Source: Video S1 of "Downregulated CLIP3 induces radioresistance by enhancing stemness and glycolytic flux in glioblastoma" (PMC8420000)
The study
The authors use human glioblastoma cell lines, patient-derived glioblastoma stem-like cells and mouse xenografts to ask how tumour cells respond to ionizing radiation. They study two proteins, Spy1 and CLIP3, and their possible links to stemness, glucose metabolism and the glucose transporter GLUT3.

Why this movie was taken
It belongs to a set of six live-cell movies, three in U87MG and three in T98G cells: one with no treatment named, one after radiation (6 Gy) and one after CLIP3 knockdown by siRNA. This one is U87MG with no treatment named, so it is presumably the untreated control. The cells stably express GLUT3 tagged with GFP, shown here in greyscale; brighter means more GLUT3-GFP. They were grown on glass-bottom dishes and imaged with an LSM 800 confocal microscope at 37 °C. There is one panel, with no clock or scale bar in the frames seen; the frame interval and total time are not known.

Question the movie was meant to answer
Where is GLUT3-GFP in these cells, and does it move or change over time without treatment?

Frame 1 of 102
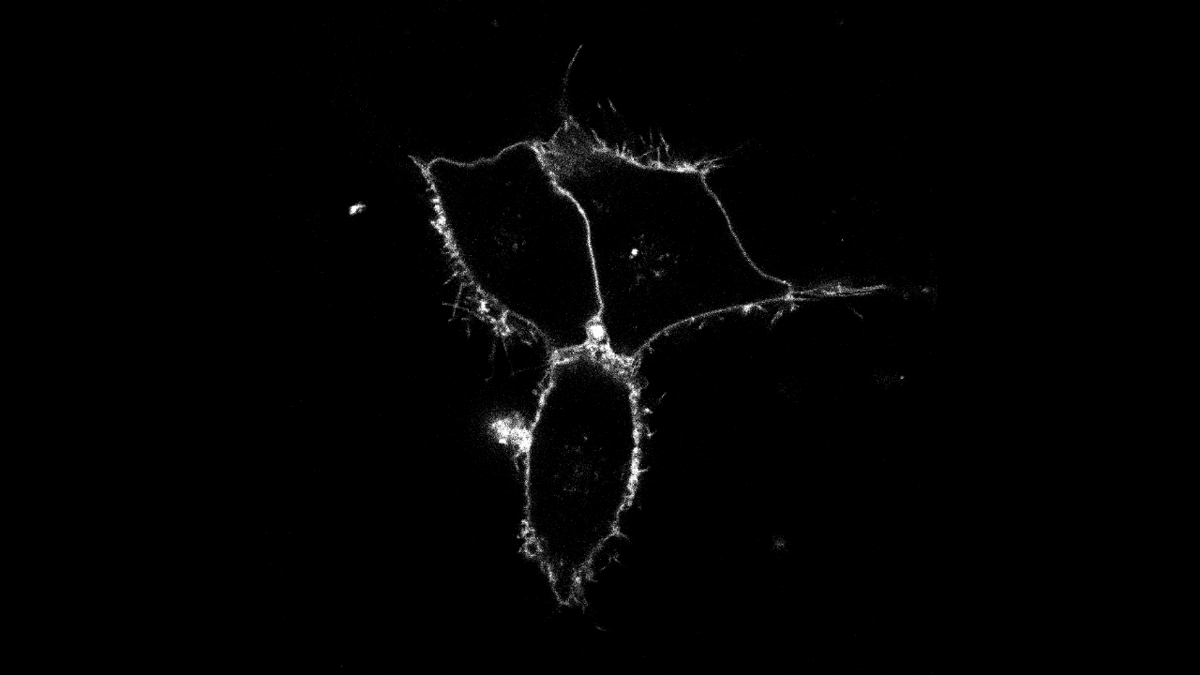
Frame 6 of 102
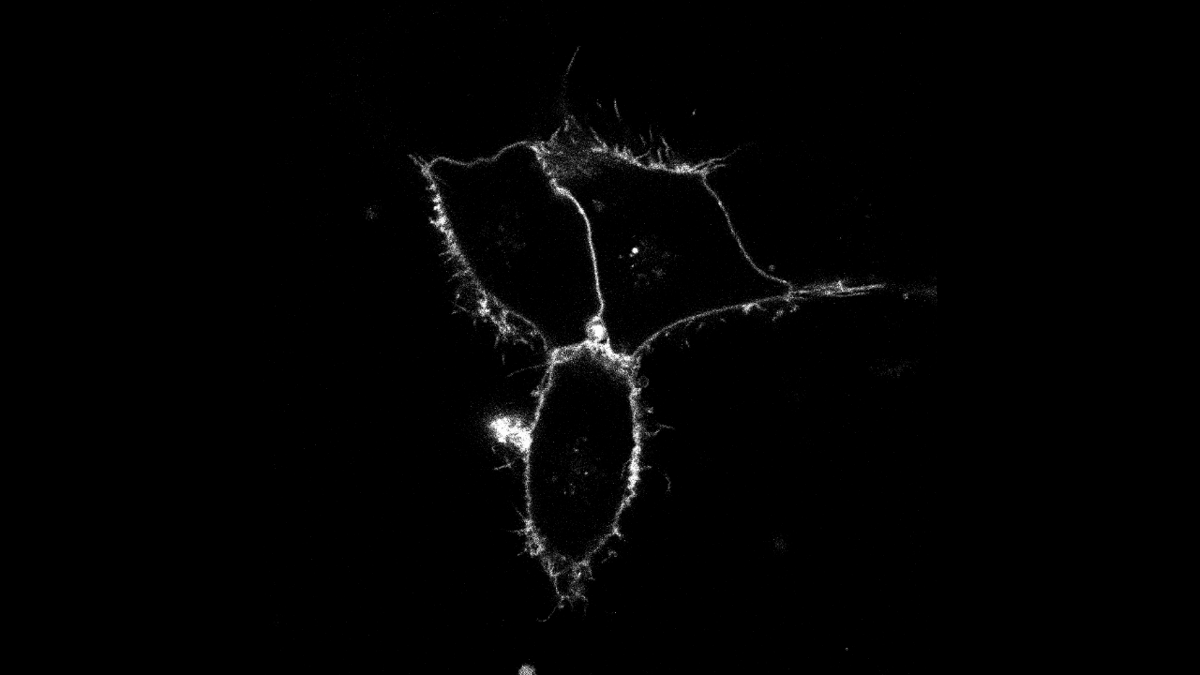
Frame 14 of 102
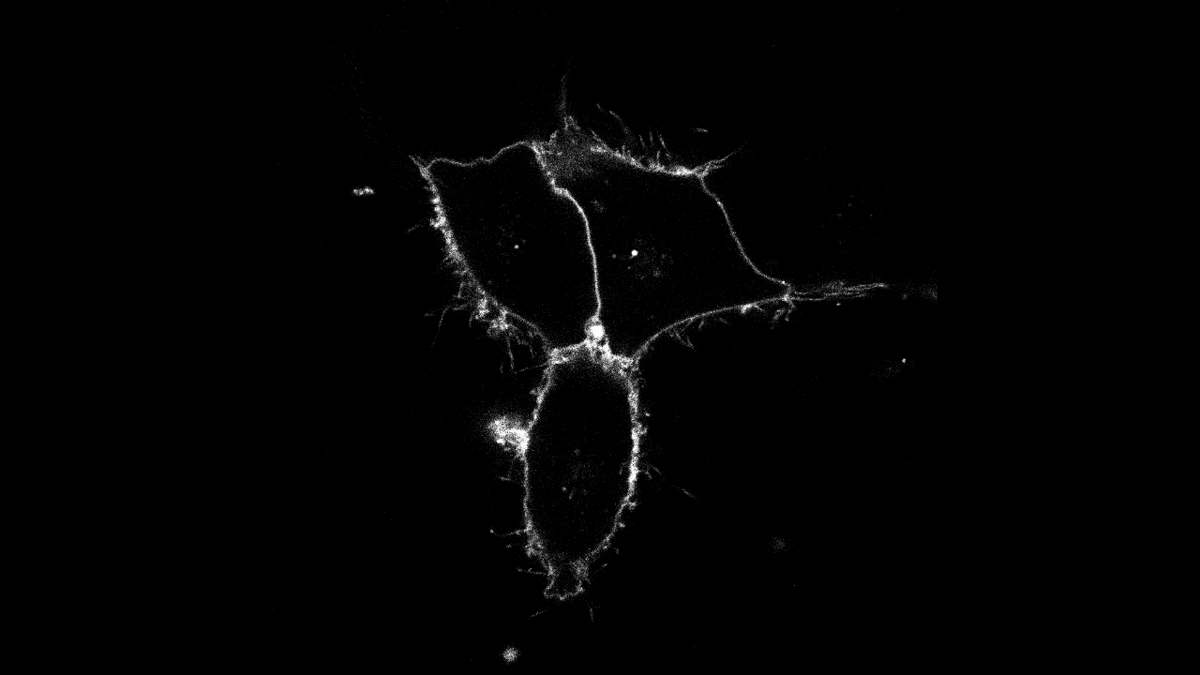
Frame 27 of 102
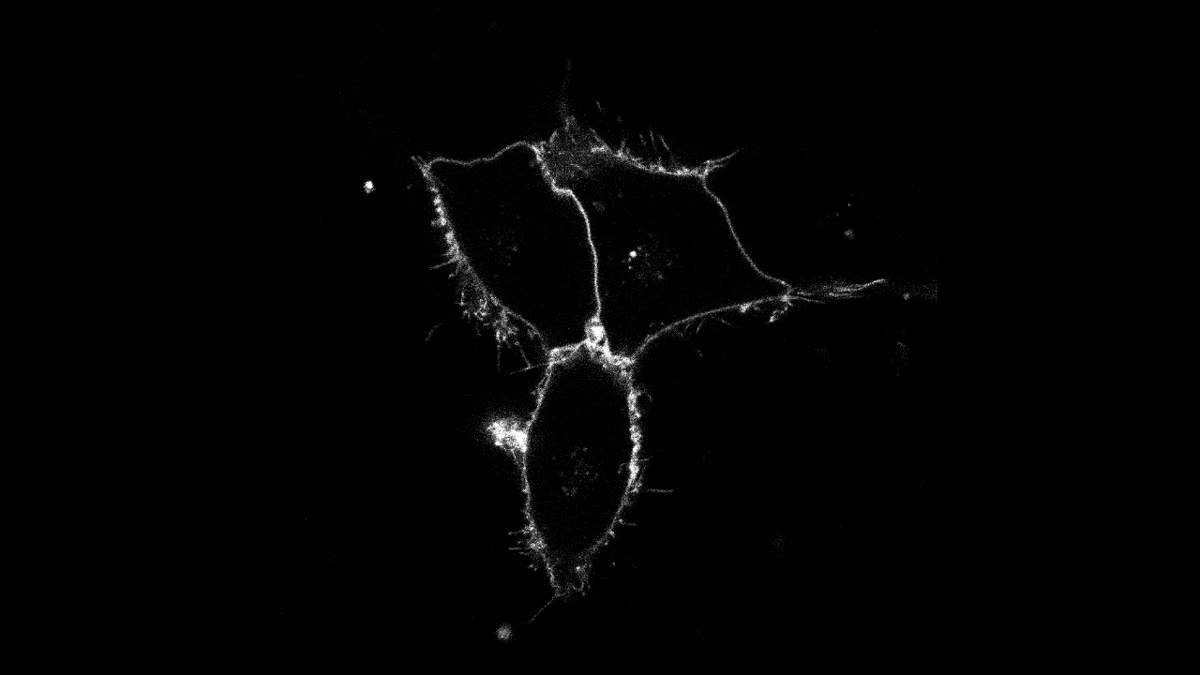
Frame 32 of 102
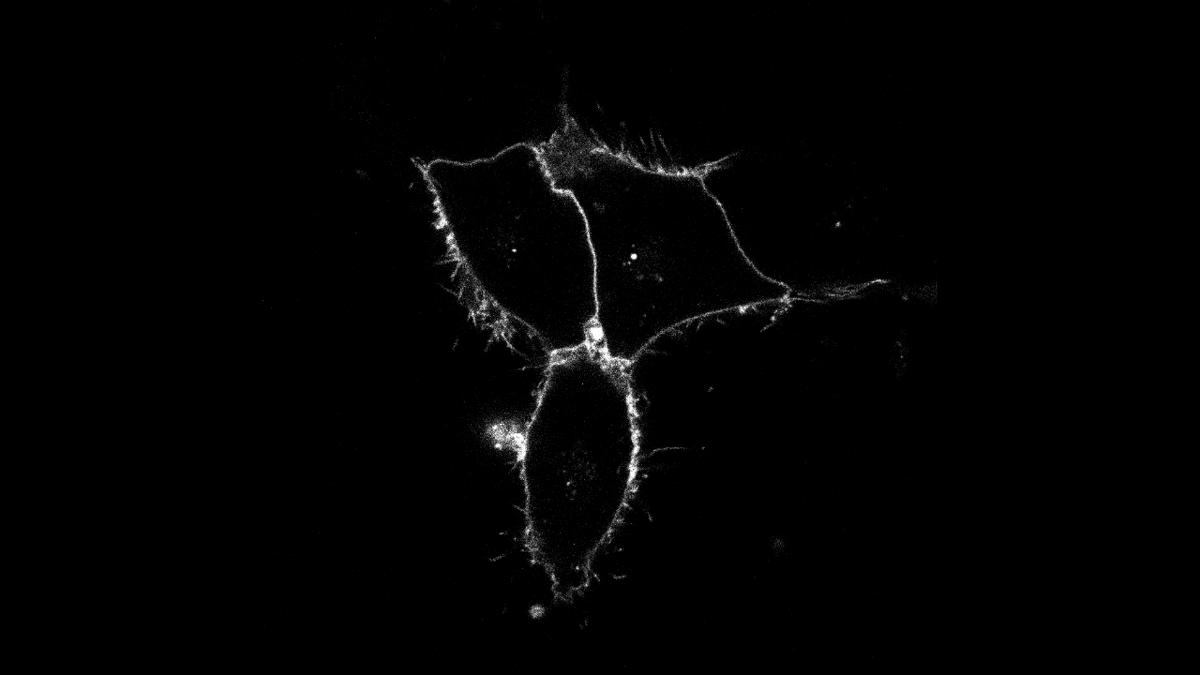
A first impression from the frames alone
Threads from two neighbouring cells meet at the same bent corner again and again. Seen: in frames 12, 15 and 26, a thread descending from the left-hand cell's fringe and a thread leaving the lower cell beside their contact meet at an acute corner. The corner lies at almost the same place each time, and parts of it show in several frames between. The notes treat these as separate filopodia. Known: filopodia of neighbouring cells can touch and adhere before a contact forms. Inference: the two cells may hold a tip-to-tip bridge, or both threads may be pinned at one adhesive point on the dish. That would let GLUT3-bearing membrane of two tumour cells touch beyond the main contact. A single filopodium kinked at a pinned point, or crossing at different heights, could look the same.

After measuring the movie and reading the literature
A bent filopodium briefly met by neighbouring threads
Threads from two neighbouring tumour cells line up at one corner in a handful of frames, but a clear join there is seen in only one frame, and the corner remains as a bend or fork when the neighbour's threads are not visibly connected to it.

The tests that would settle this, a z-stack, two colours and cutting one thread, cannot be run on a single-plane, one-colour movie. What follows concerns one thread pair in one movie.

The first reader saw threads from two glioblastoma cells meeting repeatedly at a bent corner. The threads are real and far above noise. A thread from the lower cell runs to about (510,374), and left-cell threads come close to its end in frames 12-15 and 26. Measured connectivity is sparser than it looks: a clear join in 1 of 28 frames (12), a clear or faint one in 5 of 28, and none in frame 1.

The bend does not need a visible neighbour. In frames 32-76 no path joins the fringe to the thread (0 of 45; contacts at x>526 excluded), yet the thread is bent or forked near the same place in 18 of 19 frames from 40 to 58. Meetings also occur elsewhere: bright spots move outward from x=533 to 510 in frames 8-12, inward from 507 to 531 in 16-19, and outward again until frame 40. This partly meets the reader's own refutation test. The thread is not visibly deflected at meetings: 370.28 against 369.88 at x=520, within scatter, though a slack contact would not show.

Some results speak against the simple reading. A free segment seen in frames 4-11 lies where the corner's hook arm then appears in 12-16, so the hook may be another thread arriving out of plane. The later leftward arm is detached in frames 43 and 55. The bend also lifts and shifts, so it is not rigidly pinned. Which cell owns each arm is therefore inferred.

Other movies show related but not identical behaviour: a bent filopodium with a bright joint and no second cell in view in S2, and a thread sliding along a short thread in S5. None of the five repeats a two-cell meeting at a lasting corner; S3, S4 and S6 were only sampled.

I favour one long-lived, bent filopodium that sweeping filopodia transiently touch or overlap, at about 0.55. Brief adhesion, or a shared sticky spot, remains possible. The source paper shows only vesicle traffic, and its Fig. 4F control crop is a different region. Transient filopodium contacts (PMC3788765) and sweeping, bending filopodia (PMC8960877) are known. What remains is one further example, not a new mechanism.

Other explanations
1) Brief adherent tip-to-tip contact, frames 12-15 and 26: for, consecutive faint joins and a free segment that arrives at the corner; against, clear join in 1 of 28 frames, no deflection, contact spots slide. About 0.17.
2) Both threads held at one adhesive spot on the dish: for, repeated use of nearly one place; against, the bend lifts in frame 33 and shifts later, and other meetings lie up to 20 px away. About 0.15.
3) Pure crossings at different heights, with the corner an accident of projection: for, threads enter and leave the plane; against, the bend lasts over many frames. About 0.12.
4) Noise, compression or repeated frames: contrast and frame differences speak against it. About 0.01.

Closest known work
Nearest: PMC3788765 (opened): transient filopodium-filopodium contacts in neurons, shown with adhesion markers and mostly lasting an hour or more; here glioblastoma, seconds to tens of seconds (inferred), no markers. PMC8960877 (opened): filopodia sweep, rotate, bend and buckle; covers the bending and sweeping, not a two-cell corner in the passages read. PMC10931022 (opened): U87 nanotubes formed only by cell separation and kink when supported; same line, different structure. PMC3369929 (opened): filopodia pivot and repeatedly touch neighbours in infected dendritic cells. PMC2910478 (opened): laterally moving filopodia, weak match. PMC6689027 (abstract only): filopodia adhere to matrix. Left as new: only this example in GLUT3-GFP U87MG cells, with no new mechanism.

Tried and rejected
My first claim that the corner hook is certainly the lower thread's own tip: withdrawn, because a free segment precedes it. Frame 1 as a meeting: by eye only, fails the connectivity test. Ridge deflection: no visible change, low power. Distal-end detector: failed at gaps. Test against chance meetings: not run, since threads leave the plane and cannot be tracked one by one. Searches for sliding contacts and contact guidance between filopodia and GLUT3 in filopodia: no direct match.

